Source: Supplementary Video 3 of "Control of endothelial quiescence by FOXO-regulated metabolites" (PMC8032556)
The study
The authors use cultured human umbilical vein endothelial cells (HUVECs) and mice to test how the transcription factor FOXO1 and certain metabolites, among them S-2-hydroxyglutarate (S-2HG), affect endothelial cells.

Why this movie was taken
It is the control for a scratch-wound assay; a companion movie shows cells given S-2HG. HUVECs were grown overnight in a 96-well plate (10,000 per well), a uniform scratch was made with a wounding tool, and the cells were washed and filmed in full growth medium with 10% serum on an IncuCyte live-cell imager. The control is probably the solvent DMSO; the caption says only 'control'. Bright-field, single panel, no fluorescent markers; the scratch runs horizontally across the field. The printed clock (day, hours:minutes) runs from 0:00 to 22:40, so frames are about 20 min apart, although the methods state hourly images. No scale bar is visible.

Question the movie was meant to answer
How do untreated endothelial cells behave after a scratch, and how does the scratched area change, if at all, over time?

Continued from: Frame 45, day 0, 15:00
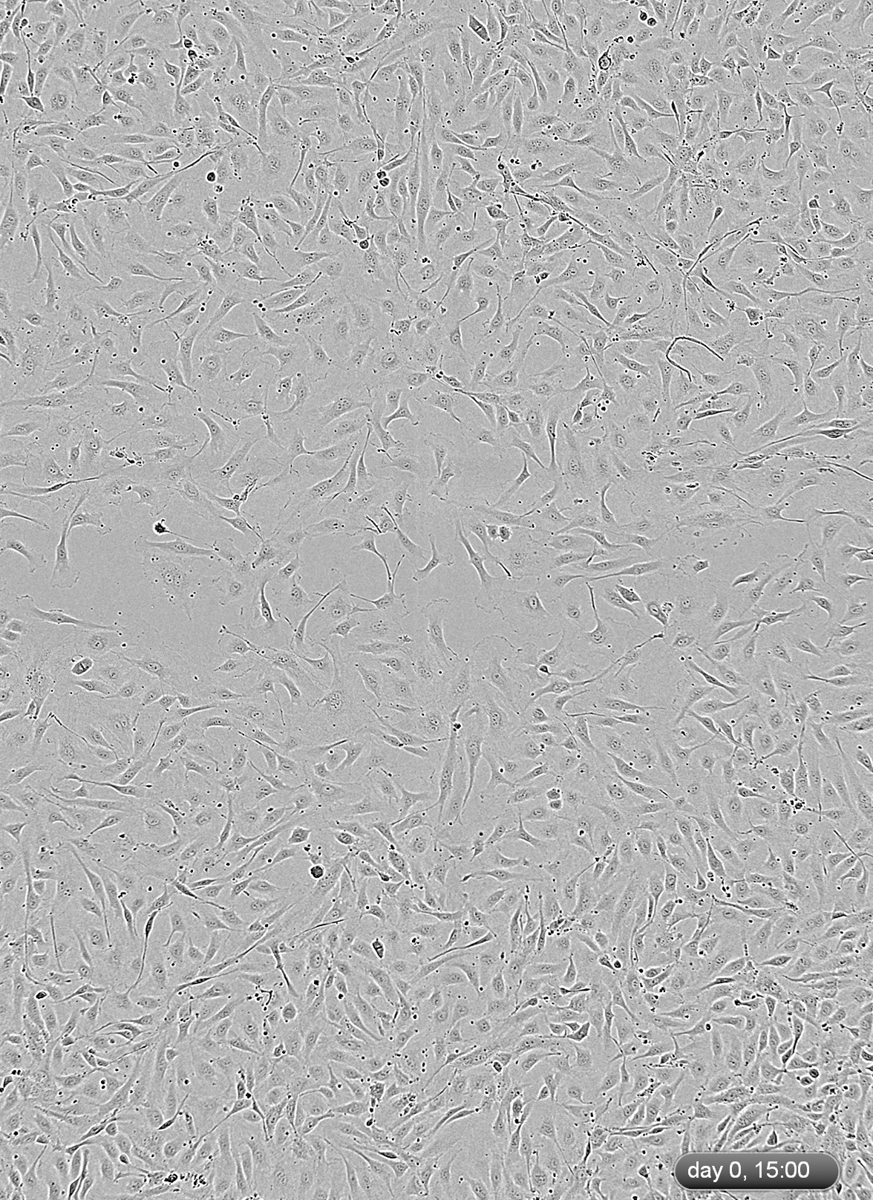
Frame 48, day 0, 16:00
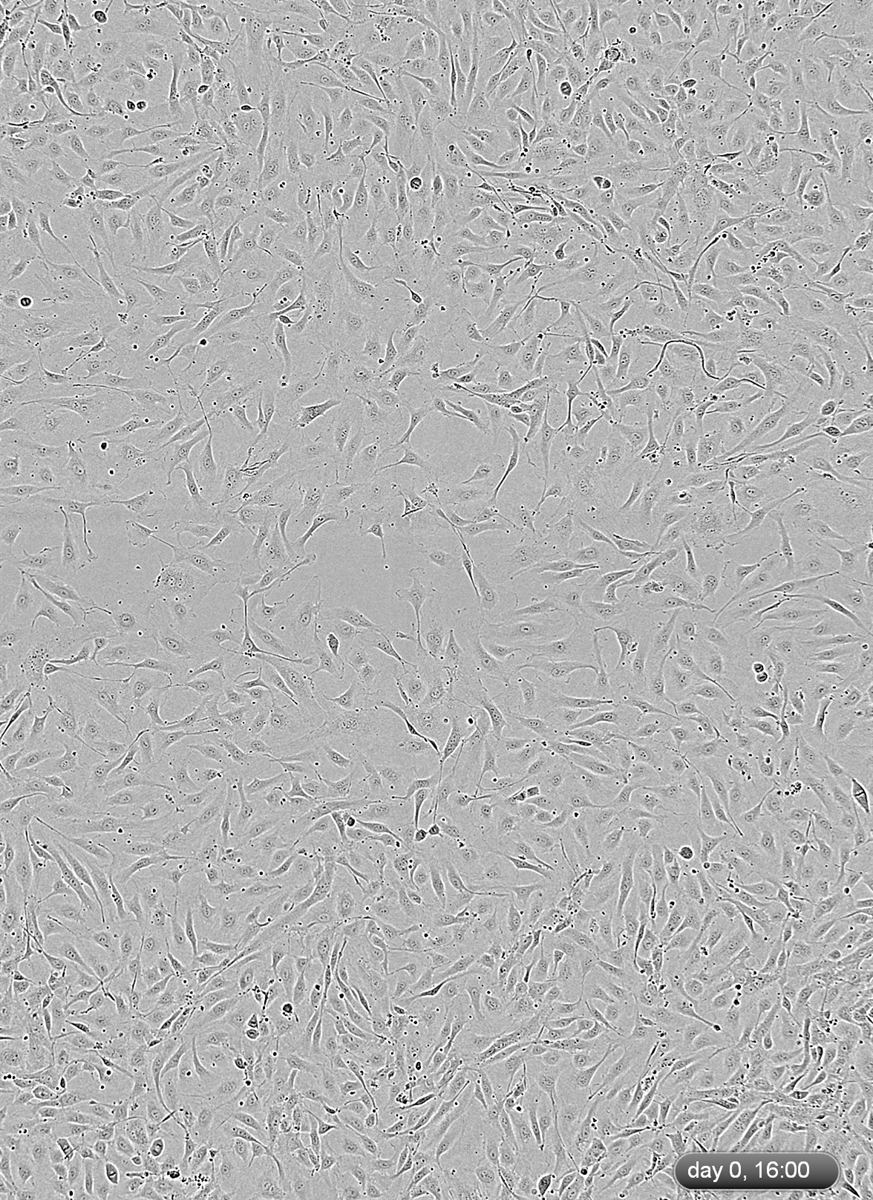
The endothelial cells are still closing the wound slowly, and the gap has become separate pockets instead of a continuous strip. Branched, stretched cells now span the space between the end pocket and a smaller central one. Several hold long, thin processes out in different directions, which probably leaves their traction poorly directed and helps explain the small net gain. The broad granular cell remains nearly in place.

Division adds cells directly at the remaining opening. The dark, rounded cell on the upper margin of the end pocket at 15:00 became a pair at 15:20 and no longer stood out by 15:40, so its daughters probably respread there. Near the former lower front, another condensed at 15:40 and was paired at 16:00. Deeper in the lower sheet, a cell shows a plate-like bar while still spindle-shaped, so its chromosomes appear to line up before rounding is complete.

The suspected dying cluster was not evident at 15:40, but dark granules lie close to its former place at 16:00, over neighbouring cells. That fits remnants of a dead cell carried about by its neighbours better than respreading daughters, though the link between the two is not certain.

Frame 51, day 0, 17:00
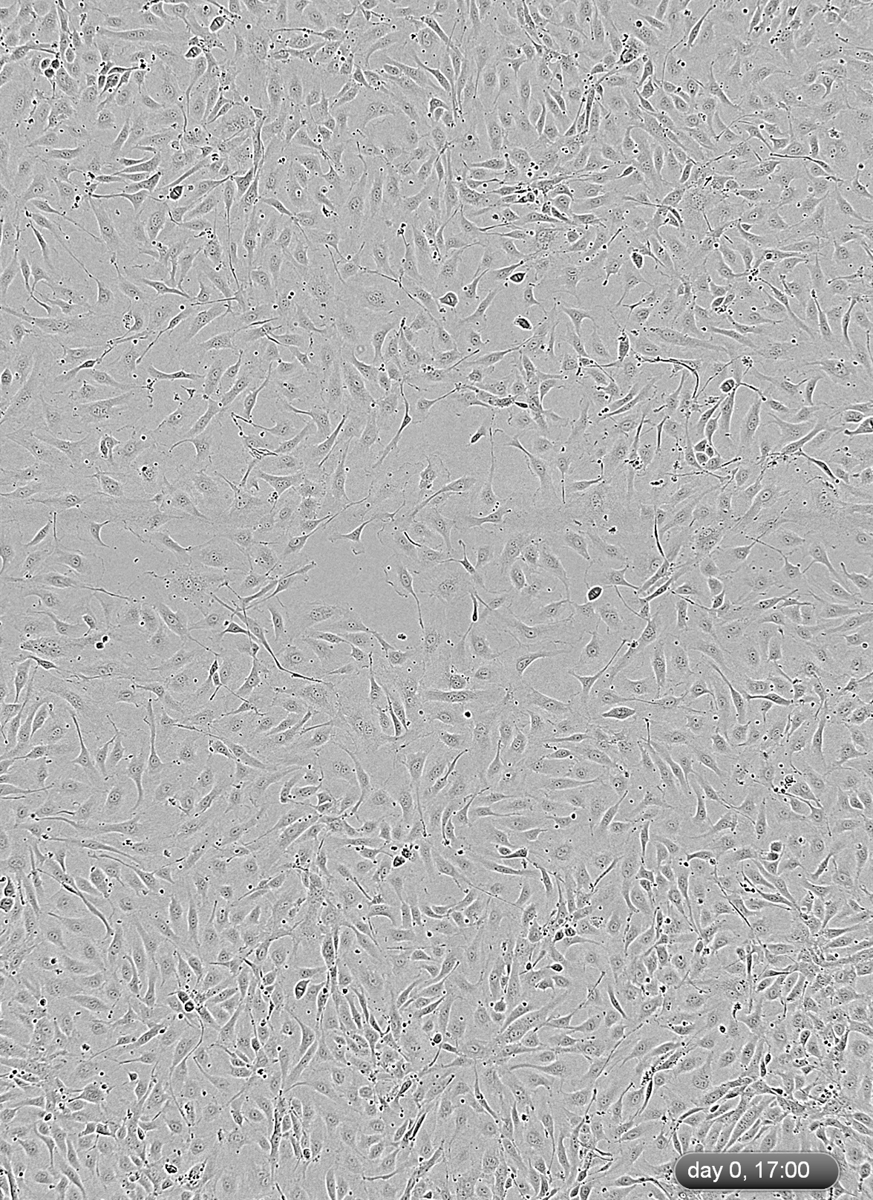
The endothelial cells are still closing the wound slowly. The end and central pockets are only slightly smaller after an hour, and bare patches persist. The branched cell between them has drawn out into a long oblique spindle, and slender neighbours now lie side by side along the central pocket. Such remodelling probably redistributes traction and contacts more than it moves cell bodies forward. The broad granular cell still shows little displacement.

Proliferation continues on both sides of the central pocket. A condensed cell on its lower margin and a dark, elongated one above it were both pairs by 16:20 and inconspicuous by 16:40, so their daughters probably respread locally. Another elongated cell near its upper margin shows a plate-like bar at 16:40.

The spindle-shaped mitotic cell deeper in the lower sheet became fully round by 16:20, paired by 16:40, and its daughters were respreading by 17:00. Its elongated form was therefore an intermediate, probably before adhesions had fully loosened.

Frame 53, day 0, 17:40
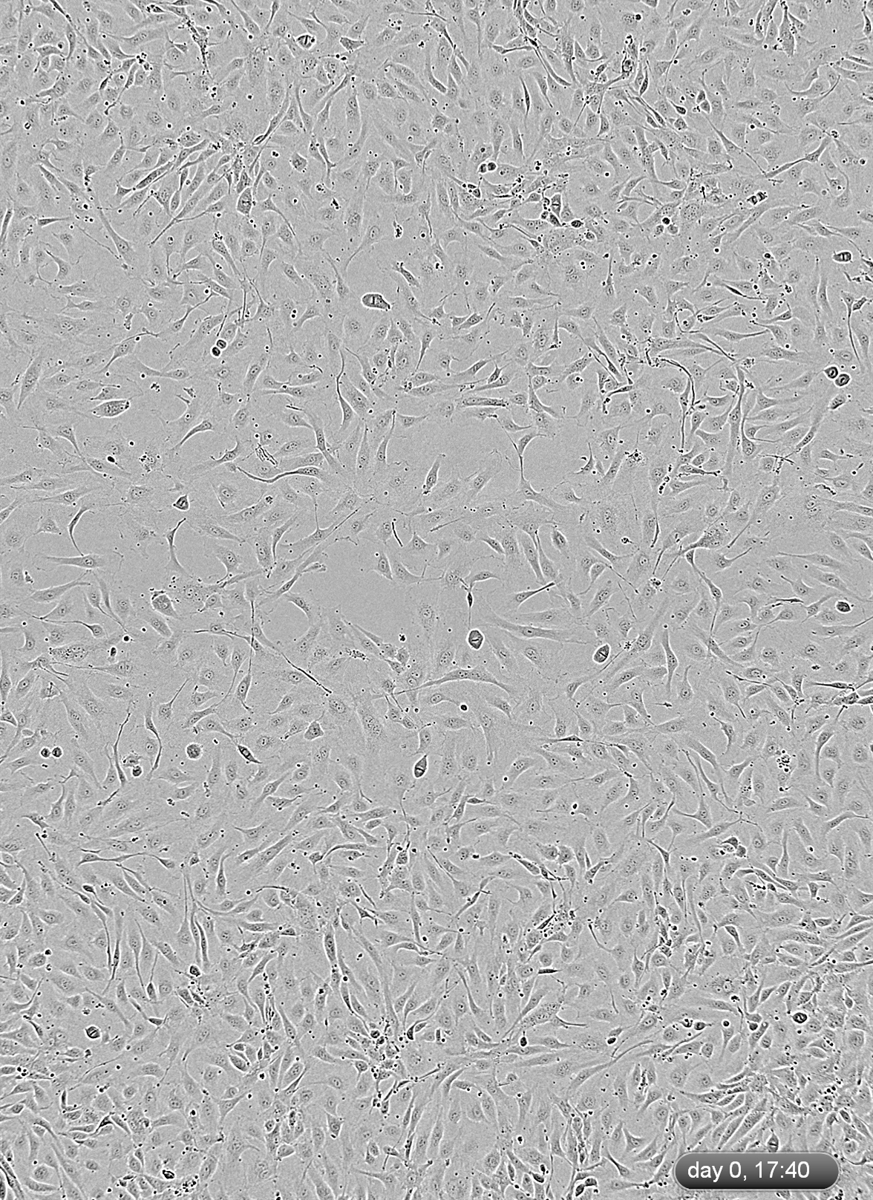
The endothelial cells are proliferating strongly around the remaining openings, while crawling has closed little more of the wound in this interval. The end and central pockets persist, with the long oblique spindle still between them, so adding cells does not immediately cover bare substrate. Mitotic cells must loosen adhesions, divide and respread before their daughters can protrude.

That cycle is quick here. Near the former upper front, a condensed cell at 17:00 was a pair by 17:20 and inconspicuous by 17:40. In the lower sheet, a refractile spindle cell became two by 17:20 and its daughters had probably respread by 17:40. Other cells are now entering or completing mitosis: one has rounded just below the central pocket, another nearby shows a plate-like bar, and fresh pairs lie in both sheets. More rounded cells stand out than at 17:00, but sharper contrast may contribute, so a rise in division rate is not established.

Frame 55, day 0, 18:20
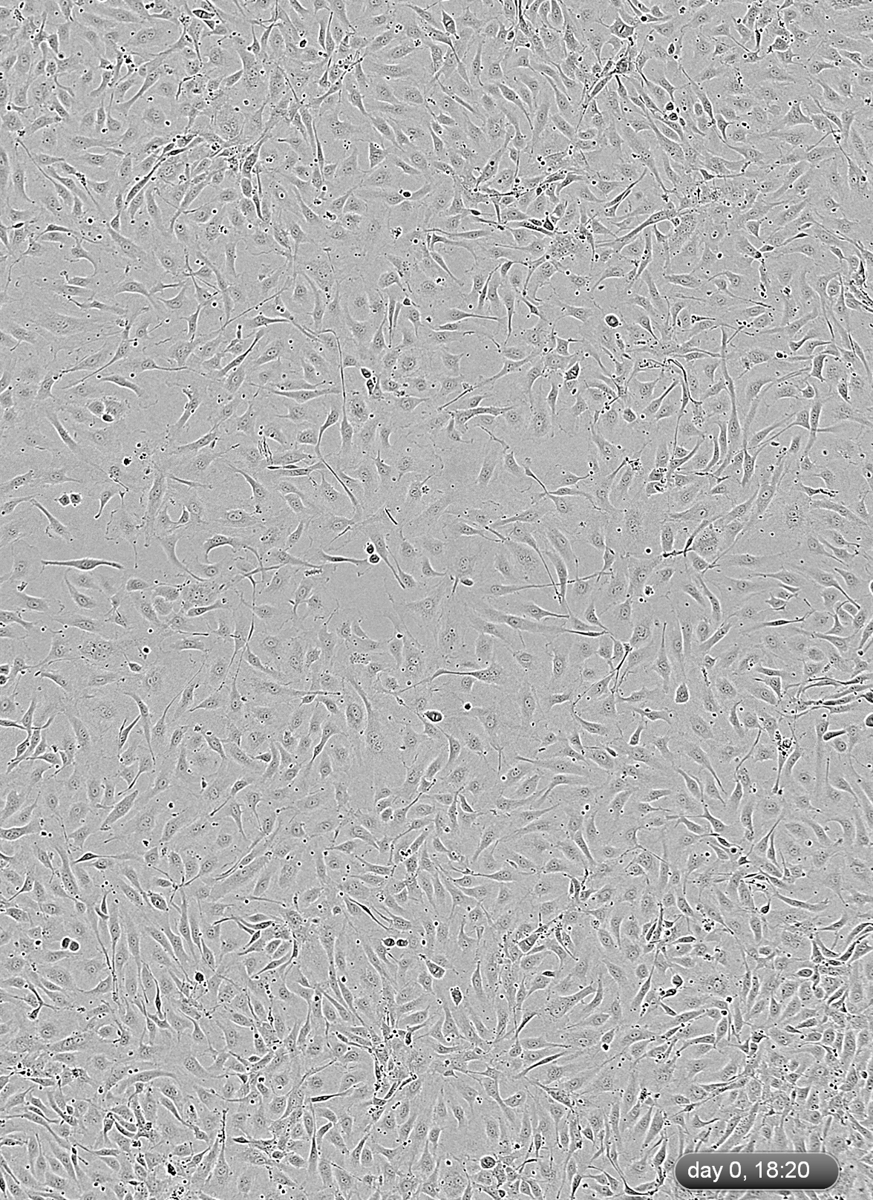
The endothelial cells keep dividing on the margins of the remaining openings, while crawling reshapes these pockets more than it closes them. On the upper margin of the central pocket, a cell that was spread at 17:40 rounded by 18:00 and was a pair at 18:20. Beside the end pocket, one cell condensed above it and became a pair at 18:20; another below it was paired at 18:00 and inconspicuous by 18:20, so its daughters have probably respread. A cell in the end pocket has drawn out into a long bipolar spindle along the opening; it may be crawling along it, or beginning to loosen its adhesions before mitosis, and one frame cannot tell these apart.

Most cells conspicuously rounded at 17:40 have divided or no longer stand out, and fewer are rounded now; that looks like fluctuation in mitosis, not a sustained rise. In the lower sheet, a cluster of small round bodies persists throughout without respreading, probably a fragmenting, dying cell.

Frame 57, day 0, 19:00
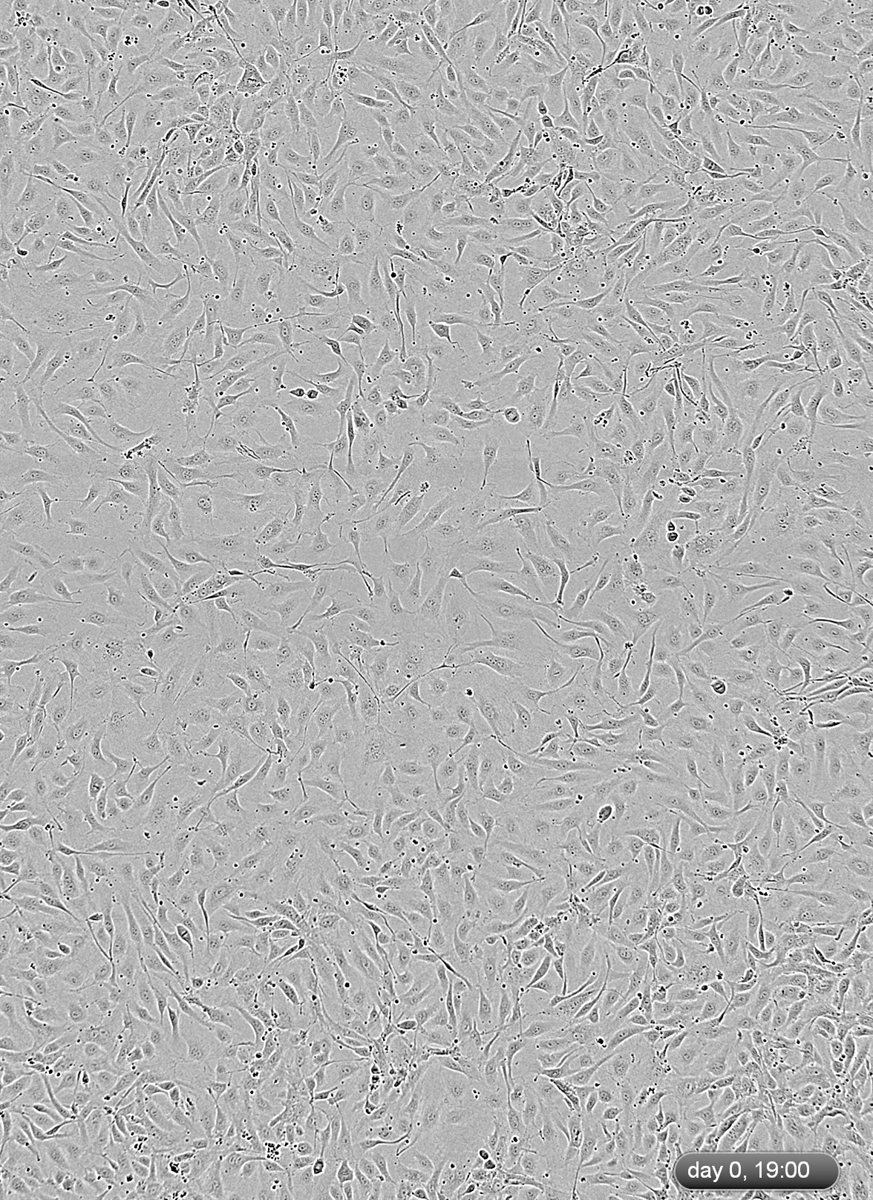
The endothelial cells are still adding daughters inside the remaining openings, which makes division part of how these last pockets fill. The bipolar spindle in the end pocket condensed into a dark, rounded body by 18:40, and by 19:00 two small, flattening cells lie at its site. It was therefore probably entering mitosis at 18:20, and these are probably its daughters. The pairs beside the two pockets at 18:20 have also lost their rounded look, consistent with renewed adhesion.

Mitosis continues elsewhere: in the merged region, a cell round at 18:40 is a pair now, and in the lower sheet one cell ran from round to paired to inconspicuous within 40 minutes. Another there now shows a plate-like bar.

Thin cells span the former strip, but bare patches remain, with only modest further closure. The suspected dying cluster in the lower sheet has still not respread, which strengthens that reading.

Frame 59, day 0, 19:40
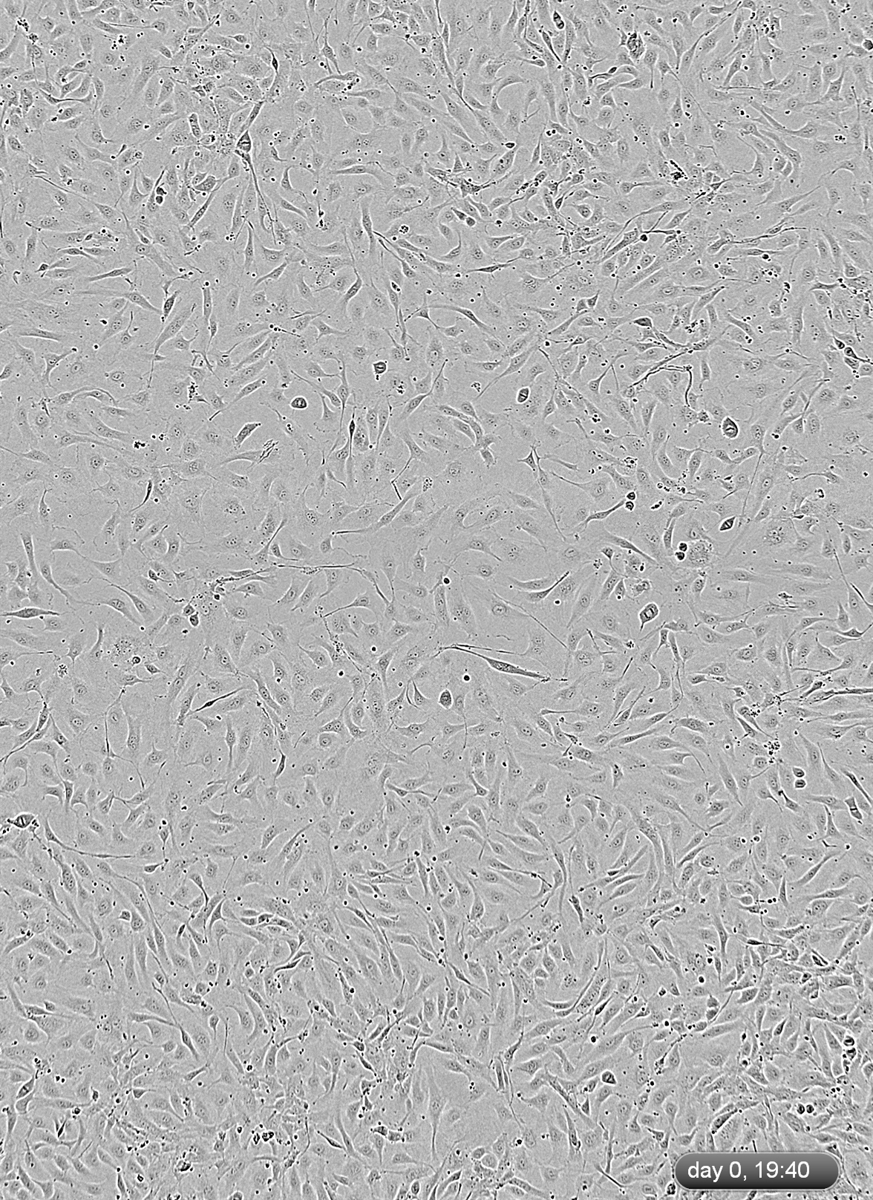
The endothelial cells are dividing actively in and around the closing wound, while crawling adds little further coverage. Above the former gap, one spread cell drew in to a condensed teardrop by 19:20 and was fully round with a metaphase-like bar at 19:40. Two others nearby, both condensed at 19:20, are now pairs. Entry into mitosis thus takes a spread cell to full rounding in well under an hour, probably through loss of most adhesions and rising cortical tension.

Exit is similarly quick: a round cell in the lower sheet was a pair at 19:20 and is inconspicuous now, so its daughters have probably respread. Fresh rounding in the loosely filled middle shows that bridging cells have not stopped cycling, as full contact inhibition would predict. Slender cells still span this region, with bare patches between them, so thin coverage has replaced a clear gap but has not yet become a compact monolayer.

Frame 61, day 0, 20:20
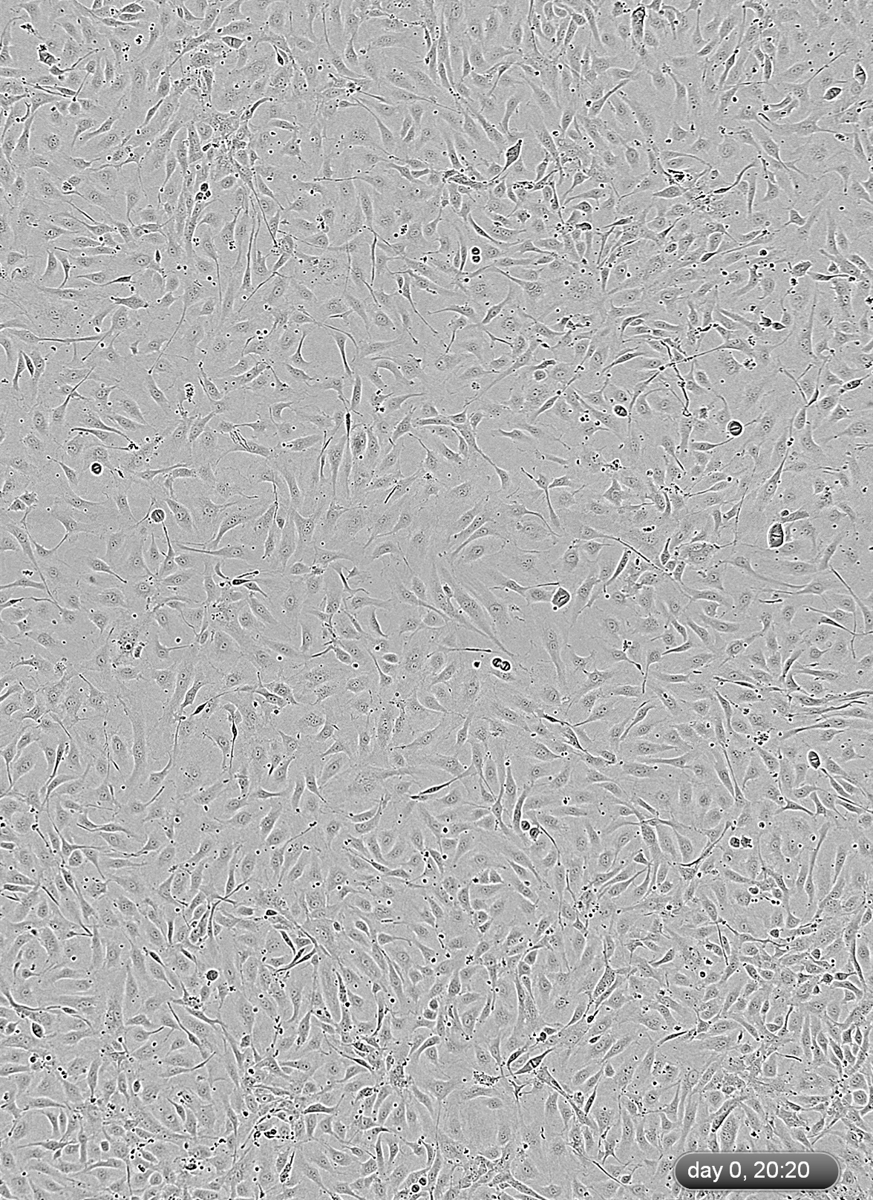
The endothelial cells are still dividing in and around the former gap, while migration produces only modest further coverage. In its sparse middle, what is probably one long spindle at 19:40 had contracted around a metaphase-like bar by 20:00 and is a pair now. A nearby round cell was paired by 20:00 and had lost its rounded look by 20:20, so its daughters have probably readhered. Elongation and division therefore coexist in these bridging cells.

Mitotic timing varies. Above the gap, one rounded cell has kept a metaphase-like bar at 19:40, 20:00 and 20:20 without splitting, so it has been held there for about 40 minutes; it may be waiting for its last chromosomes to attach to the spindle, although an abnormal division is possible. Another, round at 20:00, is now slightly elongated with dark bars, perhaps entering anaphase.

Thin cells still leave bare patches between them. In the lower sheet, a cluster of small round bodies persists without respreading, still favouring death or debris.

